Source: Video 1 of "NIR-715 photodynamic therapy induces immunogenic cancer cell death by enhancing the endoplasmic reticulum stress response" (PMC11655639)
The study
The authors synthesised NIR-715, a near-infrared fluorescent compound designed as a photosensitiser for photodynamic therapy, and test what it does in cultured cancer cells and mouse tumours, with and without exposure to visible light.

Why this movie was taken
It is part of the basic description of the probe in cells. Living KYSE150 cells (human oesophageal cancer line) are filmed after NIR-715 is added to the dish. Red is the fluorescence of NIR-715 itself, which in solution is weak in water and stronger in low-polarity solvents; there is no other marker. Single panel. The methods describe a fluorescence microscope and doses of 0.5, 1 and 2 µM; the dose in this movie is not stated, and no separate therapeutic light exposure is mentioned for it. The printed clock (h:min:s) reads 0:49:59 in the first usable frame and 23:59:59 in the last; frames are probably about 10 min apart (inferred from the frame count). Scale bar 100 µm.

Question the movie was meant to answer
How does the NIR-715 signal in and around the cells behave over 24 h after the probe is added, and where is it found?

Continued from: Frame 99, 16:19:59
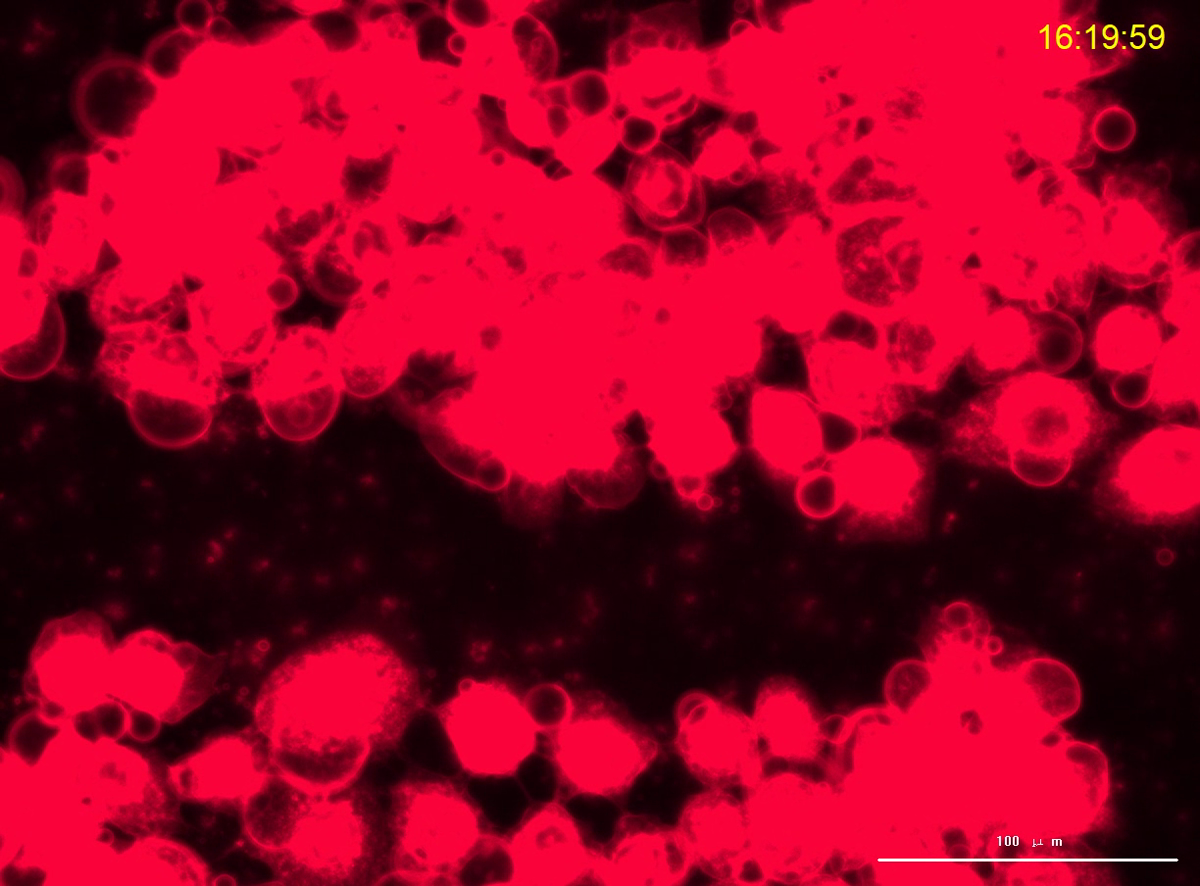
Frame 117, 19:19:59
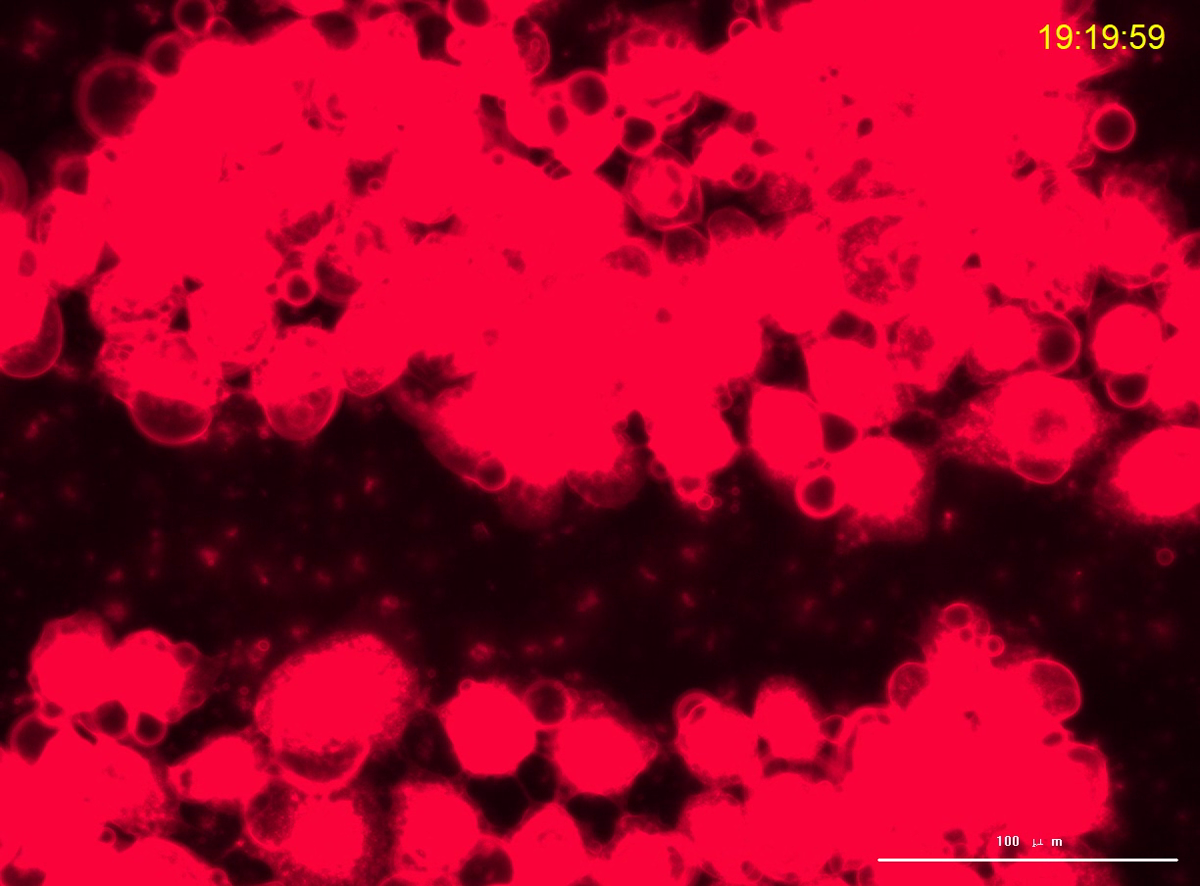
The KYSE150 cells remain injured and immobile, while their detached membranes slowly slacken and rearrange. Beside the gap, the pointed skirt of the paired cell thins to a faint haze, leaving a rounder outline with a small rimmed vesicle at its margin. The torn or folded blister membrane has probably drawn in and partly resealed around a smaller volume. The flat cell's round basal blister flattens over these three hours into a shallow, blunt-pointed cap, as if it were leaking slowly. An oval blister at the upper edge of the sheet also shrinks, whereas most others barely change.

Inside the crowded sheet, a vesicle about 10–12 µm wide shifts roughly 5 µm into an open pocket between cells, mostly in the last 90 minutes or so. It probably loosened from its neighbour and drifted, since nothing else suggests active motility. Its rim brightens around a dim interior, in keeping with NIR-715 partitioning into membrane rather than water.

Dye signal still creeps upward, so the flat cell's nuclear dimness is now only a small patch, though glare remains an alternative to nuclear entry. Puncta in the gap brighten too, which fits dye-binding debris or aggregates and needs no living uptake.

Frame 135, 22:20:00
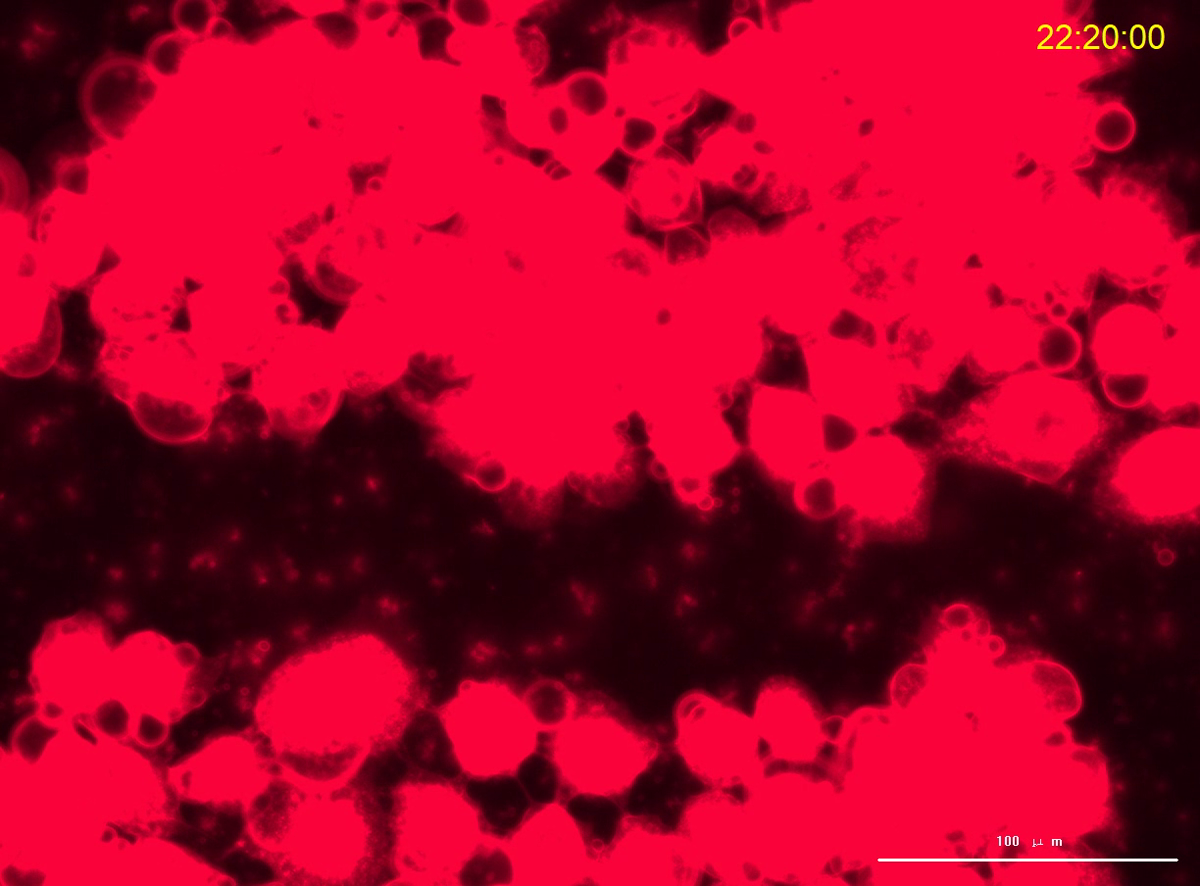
The injured KYSE150 cells are still losing membrane sacs, some abruptly and some over hours, while the sheet as a whole barely changes. The vesicle that had drifted into the pocket inside the sheet vanishes in a single 10-minute step, 19:30 to 19:40, and a smaller rimmed body of about 8 µm remains along the wall. The pocket's other edges stay sharp, so a focus change is unlikely; the vesicle probably burst or shrank, and its drift did not lead to a stable, freed vesicle. Beside the cell at the sheet's edge, the large rimmed vesicle keeps an evenly bright wall until 20:50; by 21:00 its outer rim has dimmed sharply and stays dim, as if that membrane had torn or thinned.

The flat cell's basal blister shows the slow mode. Already shallow at 19:20, it draws into a more pointed edge step by step, probably by continued leakage. At the sheet's lower margin, one blister cap recedes while a faint rounded compartment appears beside it, perhaps redistributed membrane. A round particle crosses the gap between 20:00 and 20:30, loose debris carried by the medium.

Most other rims persist, and no cell re-spreads or divides. With most cell bodies saturated, further NIR-715 gain there cannot be judged.

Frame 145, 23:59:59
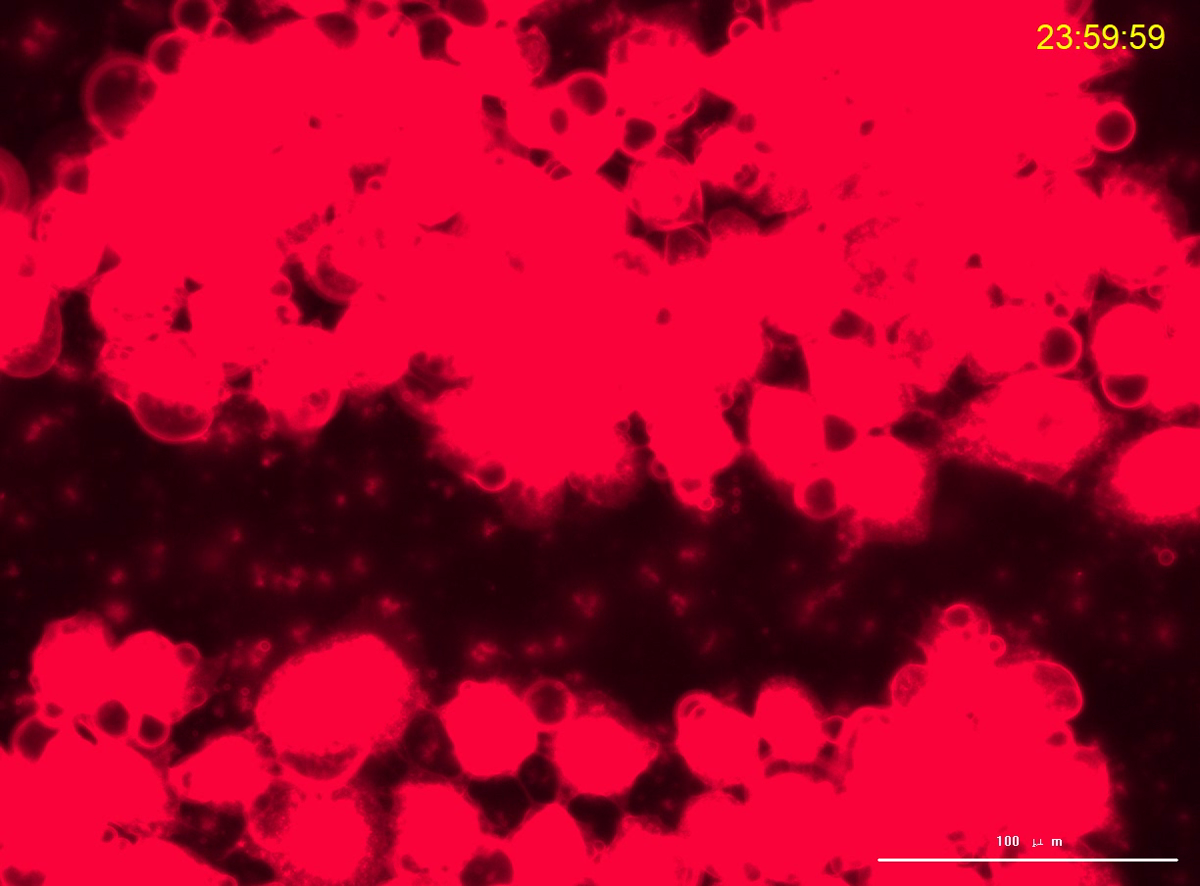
The injured KYSE150 cells end the 24 hours almost at a standstill: they keep NIR-715 and their blistered architecture, and none re-spreads or divides. Most rims hold their shape over these 100 minutes, so a membrane outline can outlast lost volume control by many hours. Where the dye is not yet saturated, in blister walls and hazy margins, signal still inches upward.

Small changes continue where membrane is already slack. The flat cell's pointed basal edge softens into a hazy fringe, probably as the collapsed blister settles onto it. The flat cell's nuclear dimness is down to a speck; late dye binding in a damaged nucleus is plausible, but glare could do the same. Puncta in the gap shift and flicker without net direction, as loose debris or aggregates would.

Overall, dye first marked a few rounded cells and vesicles, then perinuclear membranes, then blister walls and the bodies of injured cells. Without untreated or unilluminated cells, this movie cannot separate dye toxicity from photoactivation by imaging light.

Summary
NIR-715 is weakly fluorescent in water and brighter in low-polarity surroundings, so its signal reports both the dye load and how hydrophobic its environment is. Nothing rises above the display floor until 0:20; at 0:30 a few rounded KYSE150 cells and dots appear. At 0:50, about ten rounded cells and clustered puncta in flat cells, probably endosomes, lysosomes or lipid droplets, carry faint dye. By 1:10–1:20 more cells show cytoplasmic haze and perinuclear concentrations. Three early-loading cells bulge by 1:30–1:40, and blistering spreads through the population from roughly 2:00 to 3:20.

By 4:20 many cells carry thin-walled blisters about 25–35 µm wide, with dye in their rims and dim interiors. The plasma membrane has probably detached from the cortex as volume control failed, suggesting lytic injury, although no death marker confirms it. After about 7 h, shape changes are mostly slow: blisters shrink or flatten one by one, small rimmed vesicles appear, and a few are lost or torn within 10 minutes. Signal keeps rising, probably through passive binding in injured cells, until about two thirds of the cell area saturates by 19–22 h. No cell visibly re-spreads, divides or crosses the gap by 24:00.

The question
The movie answers this partly. Cell-associated signal emerges at about 0:30, climbs almost linearly through the first 8 h, and never falls, so no washout is seen. Unsaturated regions gain about one third less per hour by 19–22 h than at 4–10 h, but still rise at the end: uptake slows without reaching a plateau. Dye appears first in puncta and rounded cells, then, at 4:20, in cytoplasmic networks, perinuclear membranes and blister rims. Nuclei are dimmer than their surroundings in many cells early on. Around the cells the medium stays much darker, but the gap gains a faint, steady haze after about 6 h (dye in the medium or on the dish, or glare), and puncta there brighten.

Saturation covers about 29% of the cell area at 10:20 and 60–70% at 19:20, hiding final nuclear signal. Without organelle markers, the compartments stay unidentified here. In the paper's companion live movie of ER morphology, what is presumably the probe channel marks perinuclear puncta and cell margins, and the ER network itself breaks into vesicles during imaging; ER damage is therefore plausible here too, but not shown. Injury from about 1:30 onward mixes living uptake with binding to damaged cells.

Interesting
1. Large blisters persist for many hours and empty at different times. The injury itself is fairly certain; oncosis or pyroptosis is a guess. Comparing dye-free cells, dye in darkness and dye with imaging light, with a spectrally separate viability dye and gasdermin or caspase inhibitors, would test death mode and phototoxicity.

2. The first cells to load include the first to balloon, and the largest of them broadens from about 28 to 40 µm before becoming an intensely labelled core by 4:20. Early loading could predict early damage, or already damaged cells could load faster. A few cells are weak evidence. Tracking many cells with a viability dye from the moment of addition would establish the order.

3. Small rimmed vesicles, about 10–14 µm wide, appear beside cells as some blisters shrink. One rounds up beside a shrinking skirt by 6:40 and widens to about 14 µm, and another vanishes within 10 minutes at 19:30–19:40, so some behave like closed sacs that can fill and burst. Their origin by membrane resealing is tentative. A plasma-membrane label, a fluid-phase tracer and confocal stacks could show whether they are sealed and still attached.

